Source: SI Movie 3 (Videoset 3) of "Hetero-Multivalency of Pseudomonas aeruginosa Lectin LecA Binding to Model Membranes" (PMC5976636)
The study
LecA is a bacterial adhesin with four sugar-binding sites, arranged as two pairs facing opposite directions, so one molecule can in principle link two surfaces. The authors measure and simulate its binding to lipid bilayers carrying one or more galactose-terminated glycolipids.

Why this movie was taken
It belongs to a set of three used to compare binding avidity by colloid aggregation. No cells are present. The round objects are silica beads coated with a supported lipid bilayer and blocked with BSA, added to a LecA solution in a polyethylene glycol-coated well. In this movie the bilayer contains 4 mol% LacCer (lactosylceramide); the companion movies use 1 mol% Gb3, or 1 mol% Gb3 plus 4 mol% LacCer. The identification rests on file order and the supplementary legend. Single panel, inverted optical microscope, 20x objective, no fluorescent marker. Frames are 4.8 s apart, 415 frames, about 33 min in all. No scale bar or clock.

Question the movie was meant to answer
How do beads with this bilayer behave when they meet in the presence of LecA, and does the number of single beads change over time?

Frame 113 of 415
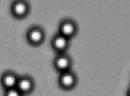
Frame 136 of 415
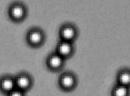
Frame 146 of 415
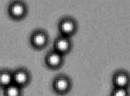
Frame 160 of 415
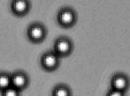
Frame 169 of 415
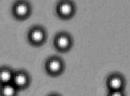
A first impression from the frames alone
Two kinds of contact coexist in one LacCer/LecA preparation: long-lived and rapidly failing. In the frames, the trio keeps contact spacing while fully visible, and its two visible members stay joined until they leave. Every traced contact among the freed beads over the same period opens within seconds to about 3.4 min. With identical coating and weak bonds, one would expect a single broad spread of lifetimes. A split this wide suggests that beads differ (LacCer load, bilayer integrity, exposed silica), or that contacts switch to a strong state past a bond-number threshold. Which one applies is inference.

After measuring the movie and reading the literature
Weak lectin bonds: most fail, two persist
In one film of beads linked by a bacterial lectin through a weak sugar, 16 of 17 counted contacts among freely moving beads came apart within three and a half minutes (the other was cut off by the film's end), while two contacts in one three-bead group at the edge held for about 15 minutes and did not swivel, for a reason the film cannot show.

What cannot be tested comes first: there is no film without lectin, no galactose rinse, no measure of coating or lectin per bead, and no second LacCer field. The cause of any difference is therefore inference.

Beads carrying the weak LecA ligand LacCer meet, touch and part. Contacts are easy to read: spacing falls to one bead diameter, stays flat, then opens. Among freed beads, 16 of 17 contacts of at least three frames opened and one was cut off by the end of the film. The longest lasted 3.4 min, the mean about one minute; a looser definition stretches the longest to 5.4 min.

In the trio at the lower left, two of three contacts persist: 5-7 for 14.7 min and 7-C for 15.8 min, both until they leave the field. The third, 5-C, was tight for a few frames and then opened by about one pixel. The trio was never fully visible. Cropping interior beads in the same way barely changes the measurements.

Is this two populations? A single exponential is unlikely (P=3.5e-5, allowing for picking the longest two). But one broad lognormal spread fits nearly as well as two classes (AIC 136.8 against 133.6). The reader's claim of two kinds is therefore not established by lifetimes. Hinge motion separates them better: two freed triples swing by about 6 degrees rms per frame, the trio by 0.3, as in Gb3 clusters. That comparison rests on one trio.

The simplest reading follows from the paper's own design: at 30 nM only one or two LecA should sit in a junction. One bridge may pivot and fail; two or more may hold and resist turning. Bead 5 behaved weakly toward C and locked with 7, so it is not uniformly sticky. However, Gb3 contacts lock at the same lectin level, so stiffness need not count bridges. A sticky bead 7 or a coating defect, and caging by unseen neighbours (bead 7 was slow early), remain live.

The companion films do not show the mixture of behaviours: 6 of 6 Gb3 contacts and 2 of 2 mixed-lipid contacts never opened.

The paper says LacCer clusters are not maintained, yet its Fig. 4d shows LacCer singlets falling to about 0.2 while the POPC control stays near 0.9. Lasting contacts in the wider field are thus implied by its data. Rolling versus sticking is known for DNA-coated colloids. What is left as new is seeing both in one weak-glycolipid lectin preparation, in a single border trio.

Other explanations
1. Coating defect, exposed silica or a sticky bead 7 (about 25%). For: bead 7 is in both persistent contacts. Against: POPC control singlets stay near 0.9 at 90 min (Fig. 4d), so such contacts must be rare. Not separable here from LecA.

2. Caging by neighbours (about 20%). For: hidden partners are possible; bead 7 moved 0.68 px/frame in frames 28-85 against 1.2-1.3 in a free dimer, and 7-C 'as a dimer' may have been part of a larger cluster. Against: 5-C opened to 17.3 px and stayed there, so the visible triangle is not closed (unequal bead size could mimic this); Gb3 hinges lock at open angles of 88-160 deg.

3. Maturation with contact time (about 10%). For: the angle settled over about 34 s. Against: a freed contact of 43 frames still failed.

4. No classes: one broad lifetime spread (about 40% as a description, compatible with the best explanation). Lognormal is only 3 AIC units behind two classes. Against: the hinge contrast, which rests on 2 freed triples and 1 trio.

Single exponential: disfavoured. Pinning to the well: disfavoured; the trio moved and turned 48 deg. Duplicate frames: none.

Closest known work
PMC5976636 (source; opened): same beads and lectin; gives average rates, unstable LacCer clusters, and 1~2 LecA per junction. It does not follow single contacts.

PMC4490366 (nearest outside paper; opened): DNA-coated colloids either roll over each other or stick, with sparse, uneven or rough coatings suppressing rolling. Same distinction; differs in linker, and behaviour is set by coating and temperature. Left as new: both behaviours in one lectin/weak-glycolipid preparation, with lifetimes, in one trio.

PMC11957375 (opened): lipid mobility on silica colloids spans three orders of magnitude within each composition; no contacts measured.

PMC8867909 (opened): silica spheres with mobile DNA linkers form freely hinging, essentially irreversible clusters; notes nonspecific interactions and bilayer degeneration over hours.

PMC5792463 (abstract only): lectin-linked vesicles, contacts grow into junctions; no lifetime classes. The Duncan and Bevan ConA/dextran paper was not found and may hold closer results.

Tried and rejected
My first draft said the trio never opened; 5-C did open, so the claim is narrowed to 2 of 3 contacts. Two distinct lifetime classes: not established, lognormal close behind. Raw border centroids gave false spacing of 13-15 px; replaced by a masked fit, checked by cropping. Spacing noise as a class marker failed. Pair 11-12 dropped as too cropped. Six contact definitions tried. Pinning and duplicate frames tested and not supported.

